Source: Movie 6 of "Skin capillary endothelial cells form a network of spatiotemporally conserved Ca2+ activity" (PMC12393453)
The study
The authors use two-photon microscopy to film calcium in capillary endothelial cells of the hairless paw skin of living, anaesthetised adult mice, return to the same regions later, and test what the gap junction protein Connexin 43 and calcium channels do.

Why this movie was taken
It is a drug test in control mice (Connexin 43 intact). Nifedipine, an inhibitor of L-type voltage-gated calcium channels, or its solvent DMSO was spread on the paw for 15 min; the same regions were filmed again 30-60 min after application. Top row: DMSO. Bottom row: nifedipine. Left: before treatment. Right: after. Endothelial cells express the calcium sensor GCaMP6s (green, brighter when calcium rises) and H2B-mCherry (magenta, nuclei). Stacks span 12 µm in depth, 3.44 s per frame, 200 frames (11 min 28 s), with a clock at lower right. Scale bar 20 µm. The movie ends with a still maximum intensity projection of GCaMP6s over the recording, in a fire colour scale (Lo to Hi); this is not a time point.

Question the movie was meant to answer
How does endothelial calcium activity compare before and after each treatment, and between DMSO and nifedipine?

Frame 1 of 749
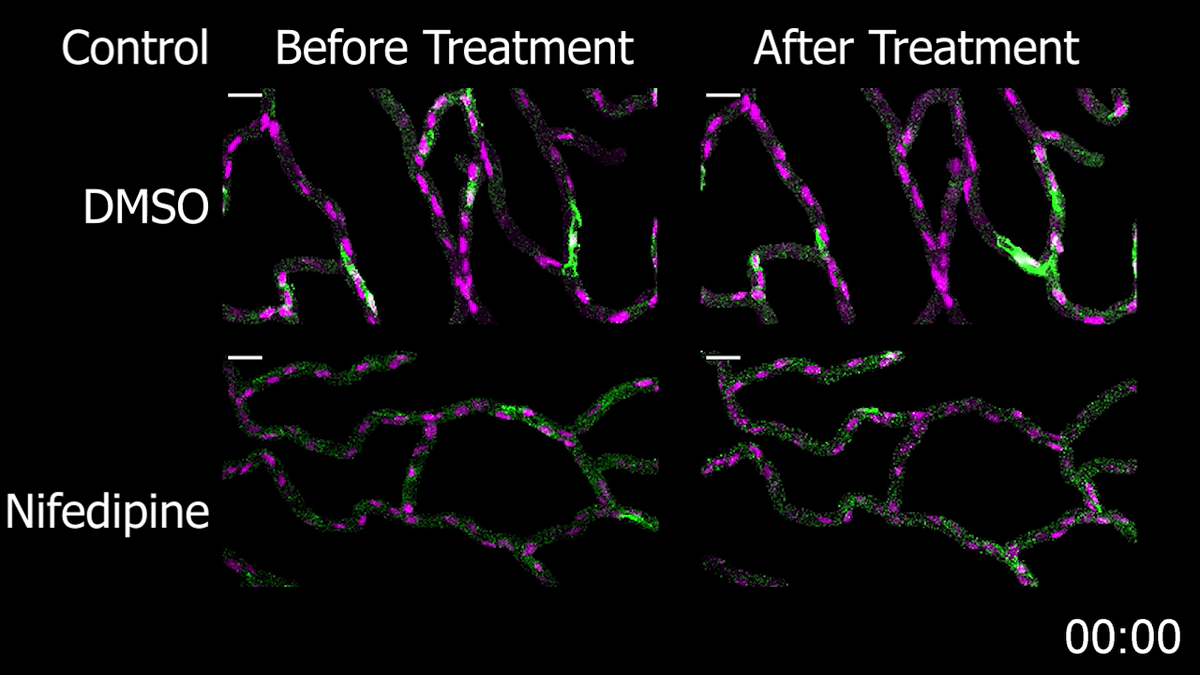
Skin capillaries are tubes of thin endothelial cells joined edge to edge, and here each cell reports its own calcium through GCaMP6s while H2B-mCherry marks its nucleus. In endothelium generally, calcium rises when stores release it or membrane channels admit it, then pumps clear it; gap junctions such as Connexin 43 can couple neighbours. The experiment asks whether L-type channels, best known from muscle and neurons, help sustain this activity, with DMSO controlling for solvent and repeat imaging. Nifedipine could also act indirectly, by relaxing arteriolar muscle and altering flow.

At this instant most cells rest at low calcium, and only scattered cells are high, so the network is active cell by cell rather than in unison. Before DMSO, high cells lie along several segments; after it, an elongated cell beside a branch point is lit along its length, including its nuclear region, and another is high farther up the adjoining branch. The nifedipine region holds a few modest high-calcium patches before treatment, and some remain, in different places, afterward. The matching branch patterns confirm that the same vessels were found again. One time point cannot give event frequency or duration, and the two regions already differ before treatment, so each is best compared with itself.

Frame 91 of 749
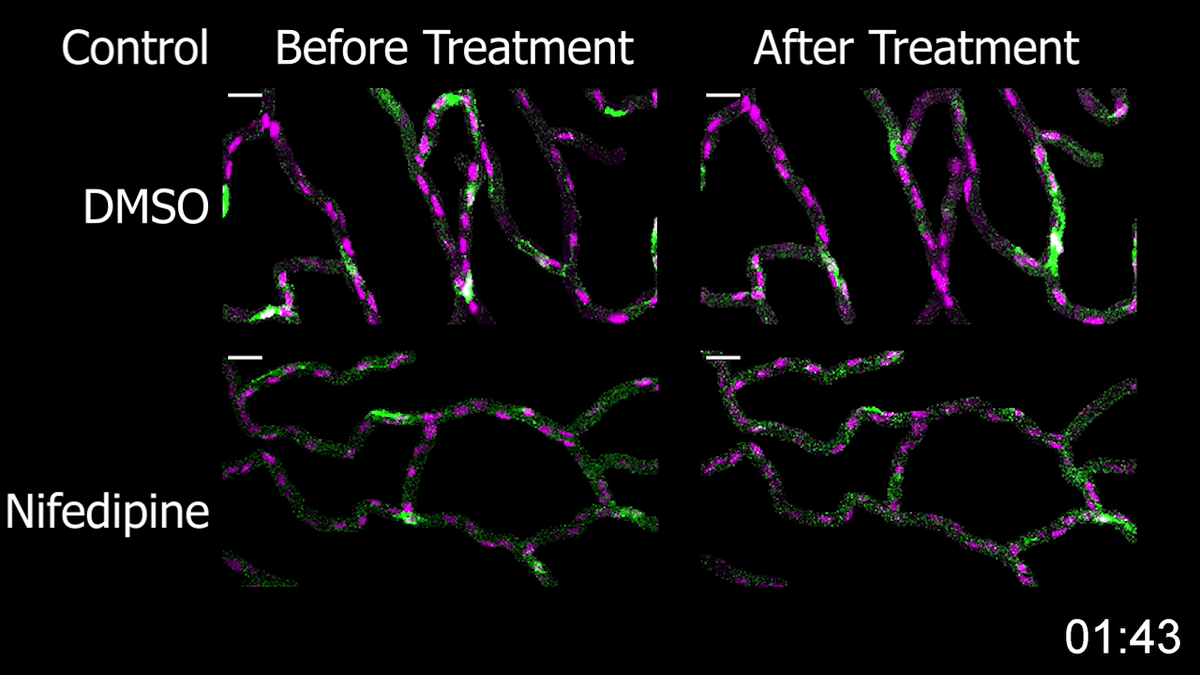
Single endothelial cells are firing calcium events on their own schedules, with durations that differ between cells. Before DMSO, the cell high at the start on the right-hand segment fades within about 35 s, and cells around the branch point below it rise from about 0:48, then decline. A side-branch cell fires around 0:34-0:51 and briefly again at 1:32, and a cell where two capillaries converge is high at 0:48, quiet by 1:08, and high again at 1:43, so the same cell can fire repeatedly. After DMSO, the elongated branch-point cell stays high for roughly 50 s, then drops while the adjoining segment rises; the side-branch cell fires at about 0:55-1:08. GCaMP6s decays within seconds, so such plateaus probably reflect continued release or entry. The handover between neighbours could be gap-junction coupling or coincidence.

After nifedipine, cells still signal: the right-hand junction fires strongly around 0:34-0:55 and more weakly later, and a cell at the upper-segment bend rises modestly several times. L-type channels are therefore not strictly required for every event, assuming the drug reached these cells; a partial reduction remains possible.

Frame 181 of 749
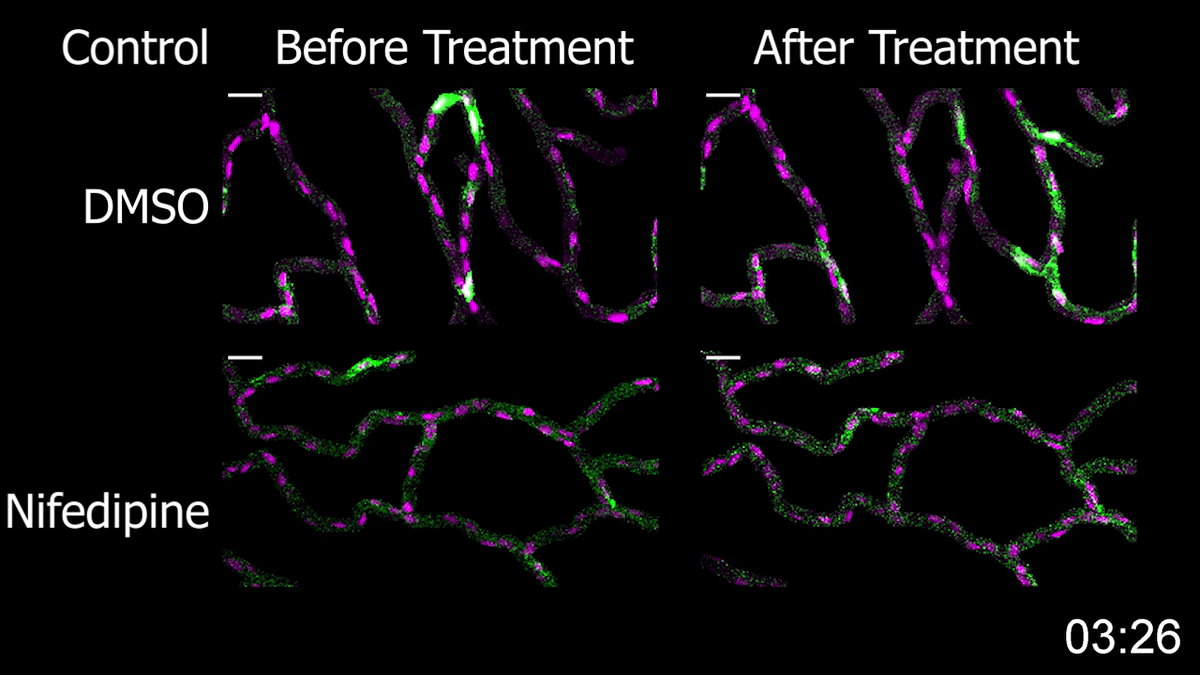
Neighbouring endothelial cells now take turns being active, and a cell that fired briefly before can hold a long plateau. After DMSO, the segment above the branch point is high at 1:56 and its lower part has subsided by about 2:30, while cells at and below the junction rise at 2:17 and stay raised. The side-branch cell, which fired for about 15 s near 1:00, rises again from 2:31, lights its full length including the nucleus, and is still high around the nucleus at 3:26 as its far end fades. The delays of tens of seconds and the incomplete spread argue against a fast wave through all cells. Local relay and independent firing would both fit, and relay need not use gap junctions: in intact resistance arteries, IP3-driven waves cross between endothelial cells without IP3 or calcium diffusing through them (PMC12243451).

Before DMSO, the cell at the top of the loop is low from about 2:24 to 3:05 and strongly high again by 3:26, so activity recurs in certain cells.

Before nifedipine, new events appear on the upper-right branch and twice on the uppermost capillary. Afterward, modest patches persist near the upper-segment bend, and the right-hand junction dips from its 1:43 level and partly recovers by 3:19. Both sessions are quieter than in the interval before by a similar proportion, so this lull is not a sign of L-type block.

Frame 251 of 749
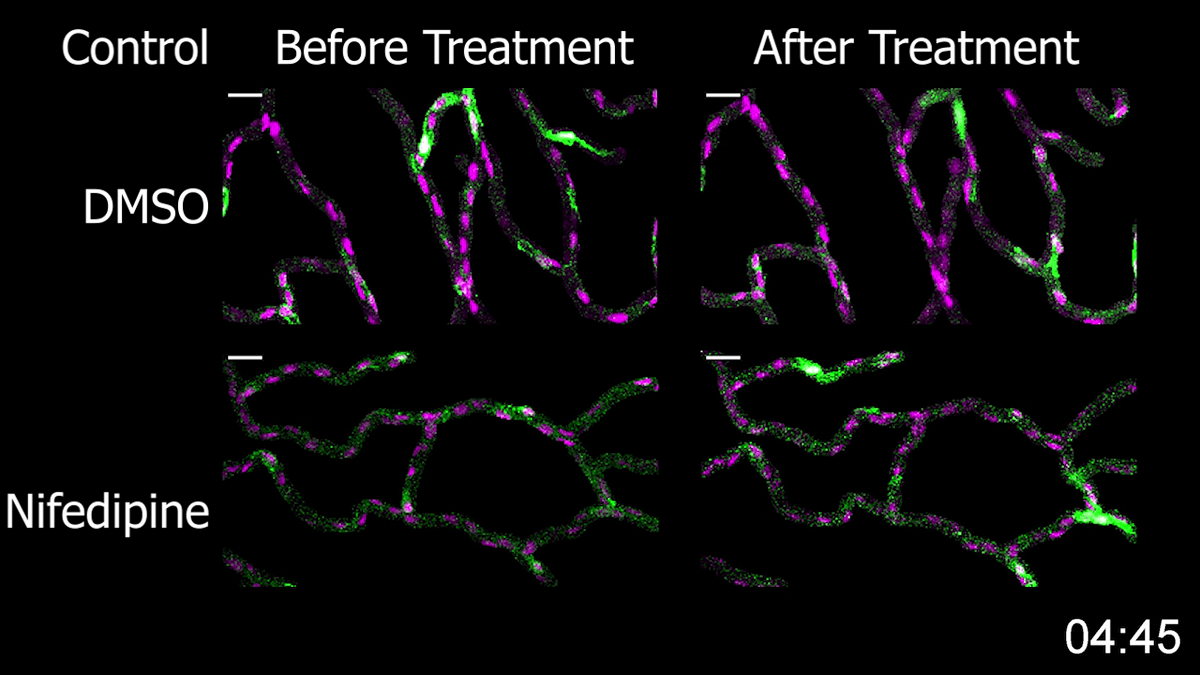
Endothelial cells in the nifedipine-treated capillaries can mount strong, sustained calcium signals. A cell on the uppermost capillary, near rest until 3:26, is high through its nuclear region from 3:30 and stays high to 4:45. At the right-hand junction, cells peak near 3:40, ease, then rise harder at 4:45. A plateau over a minute long probably needs continued entry or repeated release, so if the drug reached these cells, IP3-driven store release with store-operated entry is a plausible non-L-type source.

On the connecting capillary, activity appears midway at 4:21 and at its lower end by 4:31, then is gone by 4:45, which could be relay between neighbours or separate firing.

After DMSO, the cell beside the branch point stays high for about a minute; as it fades, the cell at the junction rises again. Before DMSO, the loop's top cell remains active while a side-branch cell fires, so long and brief events coexist without nifedipine too.

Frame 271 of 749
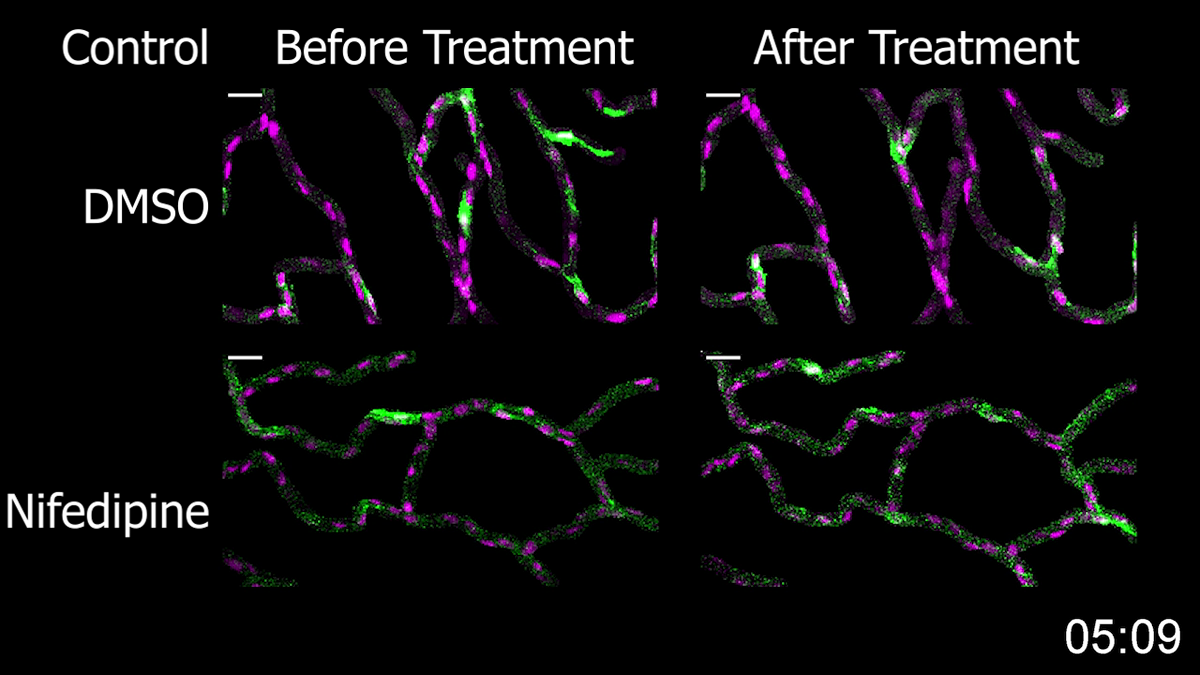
Endothelial cells are ending long calcium events while others start, so activity moves around each network without spreading to all of it. Before DMSO, the cell on the loop's left shoulder stays high until 4:55 but is down by 5:02. A drop this quick after a plateau suggests that release or entry stopped and pumps cleared the calcium. A cell on the limb inside the loop climbs over about 10-15 s to its 5:09 level, while the side-branch cell stays high throughout. It is not visibly connected to the fading cell by a chain of active neighbours, so independent firing fits better than relay.

After DMSO, the loop's right limb quietens and its left shoulder fires by 5:09, so solvent leaves this alternation intact.

Before nifedipine, the upper segment lights by 4:52, then activity narrows to a cell beside the junction that remains high. Afterward, the right-hand junction subsides, and the cell on the uppermost capillary falls by 4:59, about 90 s after onset, then rises again around its nucleus to nearly its former level by 5:09. Slow clearance from the nucleus would not make the signal rise, so release or entry has probably restarted in the same cell. Ending and re-firing thus both work with the drug present.

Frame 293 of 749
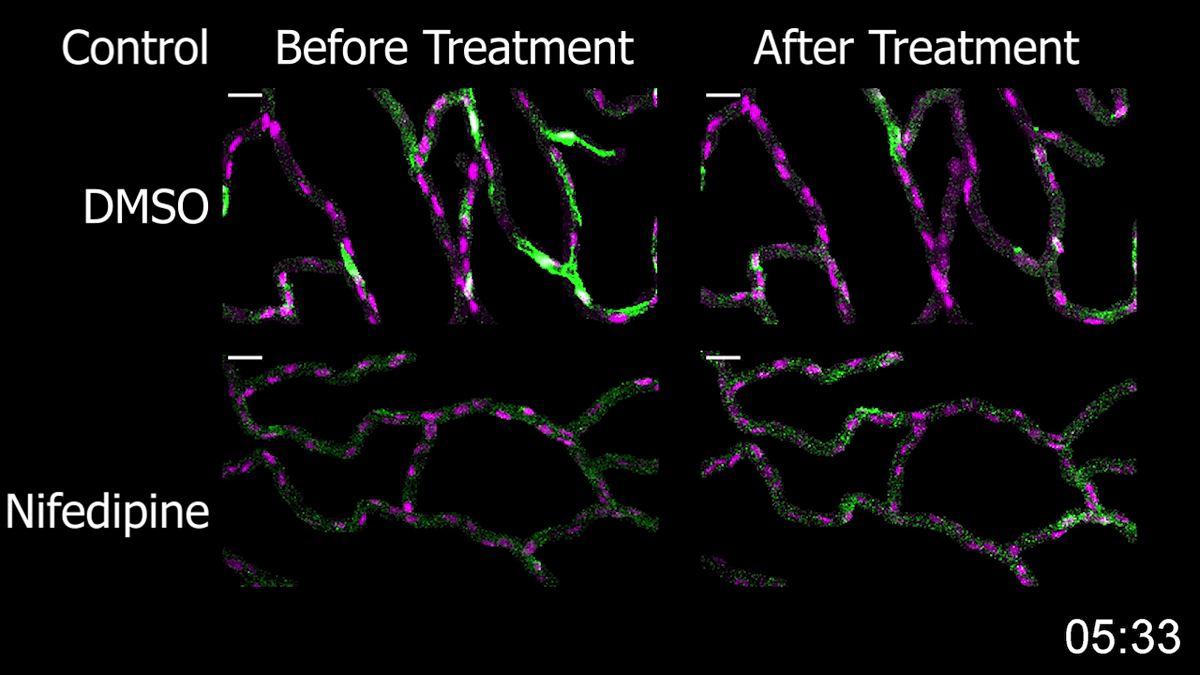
Adjoining endothelial cells can also fire almost together. Before DMSO, a cell on the limb leading into the right-hand junction begins to rise at 5:19. By 5:23 it is clearly high, along with cells below the junction and farther along that vessel; by 5:30 the junction and the upper part of the limb above it have joined. Recruitment within about 10 s is the strongest case so far for local coupling, through gap junctions or another cell-to-cell signal. The cell on the lower part of the limb above, between the junction and the lit upper part, is still low at 5:33, so activity did not pass through every neighbour in order, and a shared stimulus such as a flow change could explain it as well. Inside the loop, the upper cell fades as the one below it rises by 5:16, a slower possible relay.

After DMSO, activity extends from the left shoulder up the adjoining segment by about 5:19, then recedes.

Before nifedipine, the cell beside the junction declines until the network is nearly quiet at 5:33. Afterward, the second rise in the uppermost-capillary cell ends by about 5:19, but a cell at the upper-segment bend brightens around 5:30 and the right junction keeps modest activity. Quiet spells therefore also occur without the drug, so short gaps are poor evidence of block.

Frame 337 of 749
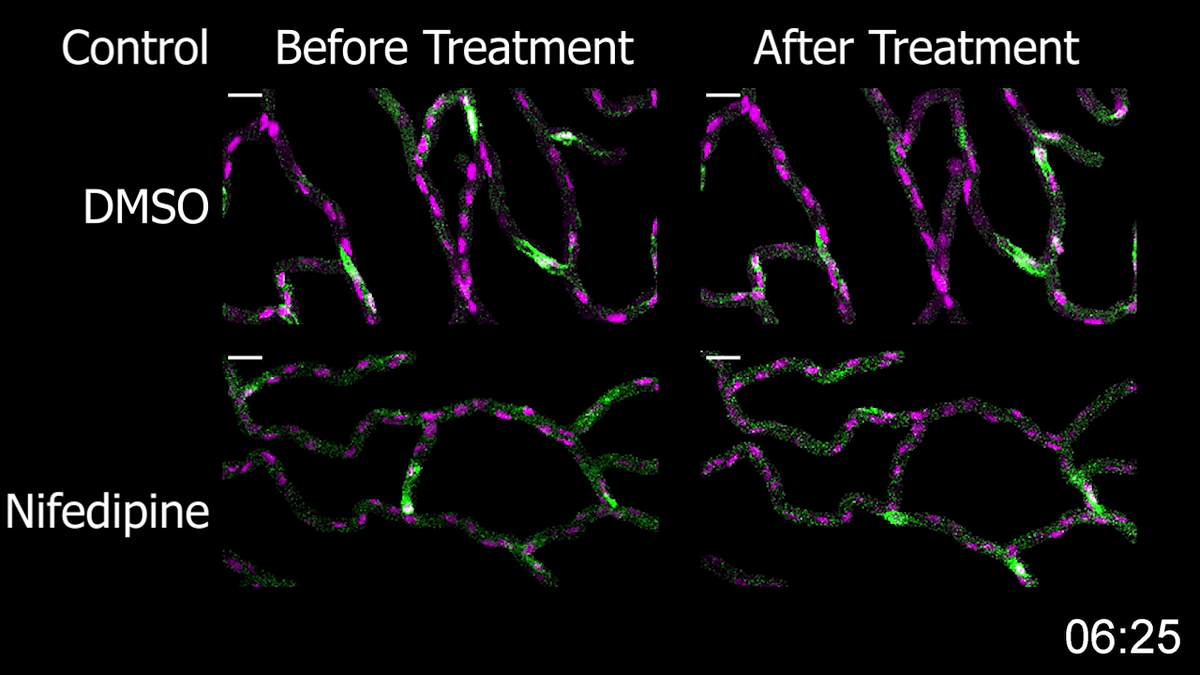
Cells that were recruited together do not stay locked together. Before DMSO, the cluster at the right-hand junction is still high at 5:44, when the previously quiet cell on the lower part of the limb above finally joins, but by 5:57 most of it has faded. The cell on the limb leading into the junction then rises again by 6:04 and stays high to 6:25, while the cells below the junction stay mostly low. If cell-to-cell coupling helped start the joint event, each cell's own stores, entry and pumps probably set its ending and re-firing. A brief event below the loop's left shoulder is over by 5:57, yet the cell on the loop's right shoulder stays high throughout.

After DMSO, cells in that same limb light by 6:14, suggesting that some sites stay prone to firing across sessions.

Before nifedipine, the connecting capillary lights midway at 6:14-6:18 and at its lower end at 6:25, a possible relay. Afterward, the limb above the right-hand junction is high from about 5:50, and at 6:25 it, the connecting capillary's lower end and the lower branch are all high, so multi-site firing persists despite L-type block, if the drug reached them.

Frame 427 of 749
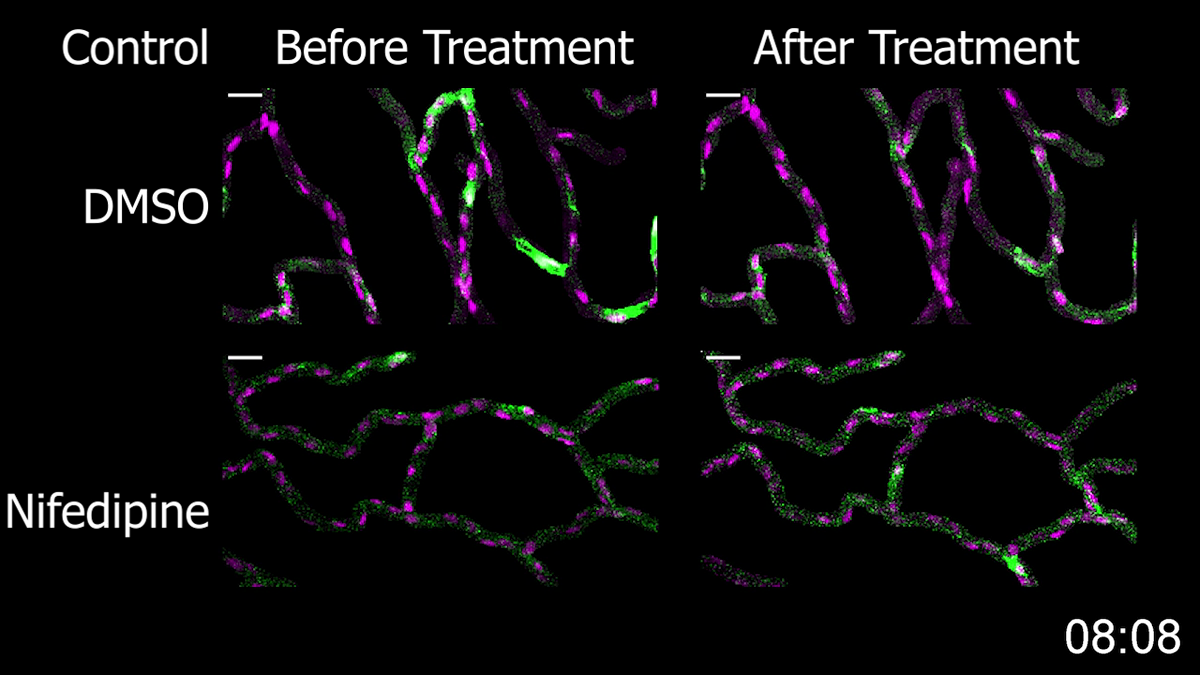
Calcium activity is spreading between adjoining endothelial cells while other cells hold long plateaus. Before DMSO, the cell on the loop's right shoulder stays high as activity reaches the apex by 7:13 and fills the left limb by 7:34; the shoulder has faded by 8:08. This ordered advance over tens of seconds fits slow gap-junction relay, though sequential independent firing remains possible. A cell inside the loop remains high from 6:42 to 8:08 with no such spread.

The limb cell at the right-hand junction falls by 6:42 but is strongly high again at 8:08, together with a cell farther along that vessel. The quieter stretch between them makes a shared trigger as plausible as relay for this repeat pairing. After DMSO, the limb and segment above that junction are jointly high at 6:42-6:59, then activity shrinks to the limb.

Before nifedipine, modest events shift between segments. Afterward, the lower branch quietens by 6:59 and fires again by 8:08, so refiring also persists, if the drug reached these cells.

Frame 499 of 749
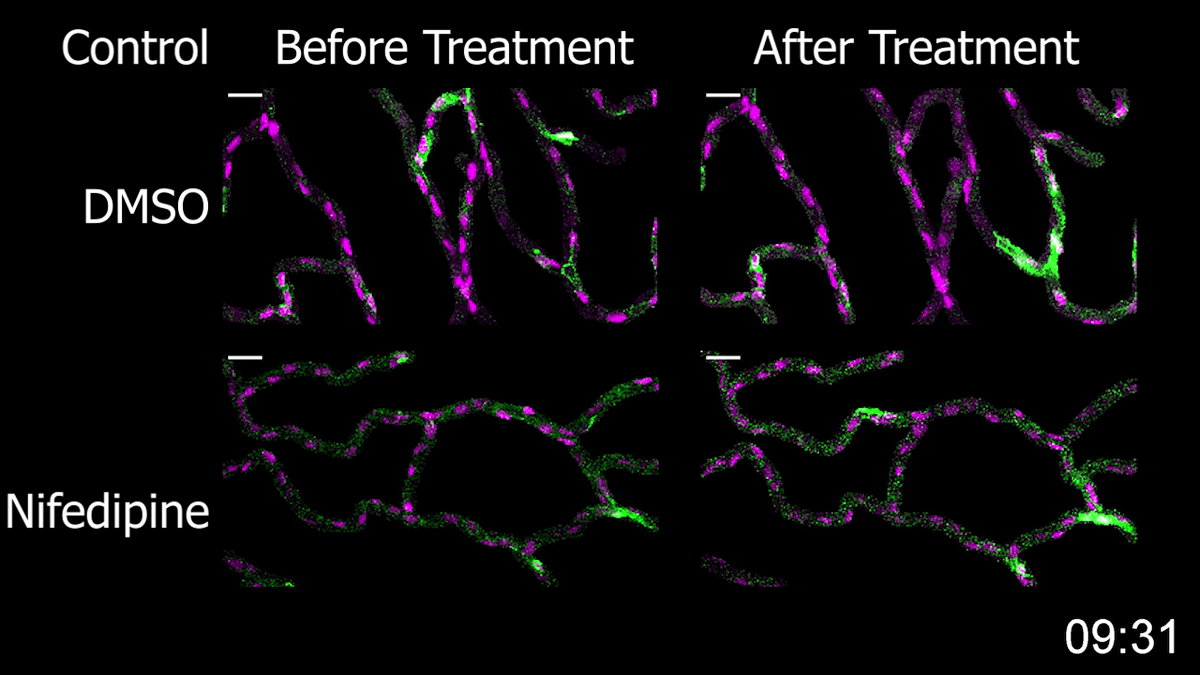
Activity at the right-hand capillary junction passes between cells, and a long plateau in one cell does not commit its neighbours. Before DMSO, the limb cell stays high from 8:08 to 8:49, yet the adjoining cell just below the junction joins only around 8:22 and is low again by 8:36. The limb fades by 9:03 as the segment above lights; signal then concentrates near the junction and is mostly gone by 9:31. This order fits local gap-junction relay limited by each cell's readiness to respond, though separate firing remains possible. The side-branch cell fires at 9:31 without a visible active chain leading to it.

After DMSO, the junction and segment above rise by 9:17, and the limb joins by 9:31, so joint activation recurs at this site.

The nifedipine network's right-hand junction fires in both sessions by 9:31, no more weakly with the drug than before it. Afterward, the cell at the upper-segment bend also peaks near 8:53, eases and rises again by 9:31. Recurrent, strong events therefore persist, again favouring a substantial non-L-type source if the drug reached these cells.

